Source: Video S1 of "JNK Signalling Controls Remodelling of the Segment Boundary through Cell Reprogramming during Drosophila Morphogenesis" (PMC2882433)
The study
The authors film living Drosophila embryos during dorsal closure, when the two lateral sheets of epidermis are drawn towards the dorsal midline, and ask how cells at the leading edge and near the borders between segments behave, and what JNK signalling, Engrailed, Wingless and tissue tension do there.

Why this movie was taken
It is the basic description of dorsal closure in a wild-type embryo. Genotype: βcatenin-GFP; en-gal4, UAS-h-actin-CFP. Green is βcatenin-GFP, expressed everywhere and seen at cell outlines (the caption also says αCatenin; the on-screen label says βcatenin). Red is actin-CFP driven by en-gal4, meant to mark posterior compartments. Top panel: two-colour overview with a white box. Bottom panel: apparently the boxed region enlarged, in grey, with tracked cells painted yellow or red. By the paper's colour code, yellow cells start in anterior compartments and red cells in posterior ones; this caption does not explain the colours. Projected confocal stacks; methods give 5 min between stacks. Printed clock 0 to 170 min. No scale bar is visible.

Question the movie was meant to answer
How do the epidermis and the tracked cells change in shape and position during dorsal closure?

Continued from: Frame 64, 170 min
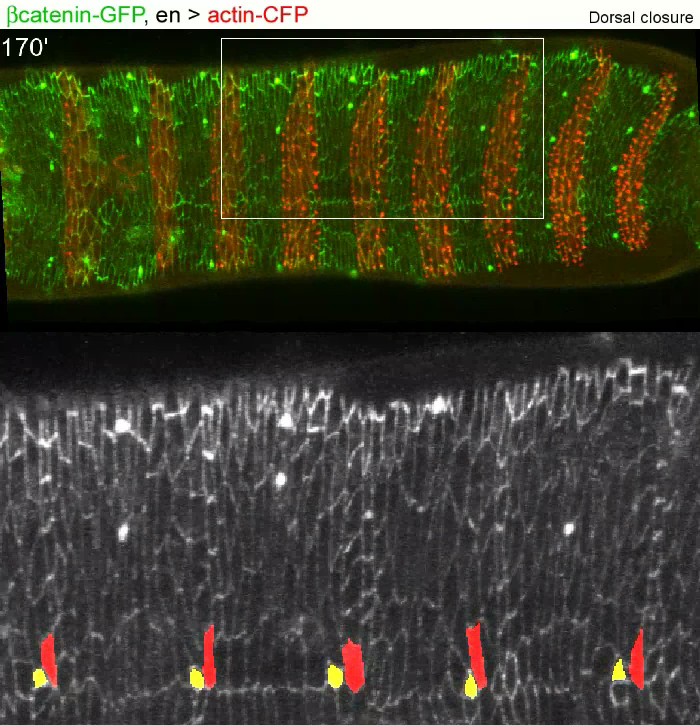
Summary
Dorsal closure seals the gap over the amnioserosa. In other work, amnioserosa contraction, a front-edge actomyosin cable and filopodial zipping drive it; forces are not measured here. Times below follow the printed clock. Early on (0' to 41'), both epidermal flanks advance as connected sheets, and their scalloped β-catenin margin becomes a smoother line, consistent with tension along it. By about 67', actin-CFP is concentrated at the edge wherever an Engrailed stripe reaches it. The posterior corner leads first (about 41' to 67'), then both corners zip strongly, joining Engrailed stripes in register. Amnioserosa apices shrink and flatten, probably through contraction and tucking under. From about 60', posterior cells move forward beside their anterior partners: the fifth by about 65', the middle (first touch about 63') and second by about 75', the fourth between about 98' and 106', and the first between about 120' and 128'. The last opening closes mostly between 124' and 132'. By 170', the seam has become a thin, ordinary-looking junction, while the epidermis has lengthened along the body axis.

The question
The epidermis moves dorsally as a sheet while its cells stay or become narrow and dorsoventrally elongated. The tracked cells also change neighbours: at 0' and 41' every red cell lies behind its yellow partner; at 86' three are level with theirs at or near the margin; by 124' to 128' all five are, and they remain beside them at 170'. Yellow cells fluctuate in shape and end mostly compact. The movie answers the descriptive question clearly for position and shape, but only partly for row identity, because direct amnioserosa contact was not always resolved and the first cell moved after its corner had passed. Compartment identity rests on the paper's colour code; actin-CFP supports it in pairs two to five, but the first red cell is barely labelled. The cause is untested here, although in the companion movie with JNK blocked in anterior cells the matching posterior cell stays behind its partner.

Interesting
1. All five red cells end on the tail side of their yellow partners (124' and 170'). In pairs two to five the yellow cell appears as an actin-CFP-poor cell with the Engrailed stripe on its head side and a labelled red cell on its tail side, clearest in the second, middle and fifth. Insertion is therefore polarised and encloses an anterior cell among posterior ones. This fits the "mixer cells" of other work, which cross into the posterior compartment and turn on Engrailed (PMC6469929). Here the second, middle and fifth stay darker than their neighbours to 170', perhaps because the reporter lags. Engrailed staining with lineage labelling would test this.

2. The first-to-fifth pair distance barely changes from 0' to 86', but grows by about 30% between 122' and 170'. Sealing may let the epidermis yield to head involution. The stretch is quite certain; its cause is a guess. Blocking head involution, or cutting the epidermis by laser and measuring recoil, would test this.

3. Actin puncta on Engrailed stripes are few at 67', multiply steadily through closure and level off near 158', always sparsest on the stripes nearest the head. They could be hair-forming foci maturing tail to head, but uneven expression or focus could contribute. Longer imaging with a ubiquitous actin reporter would distinguish these.

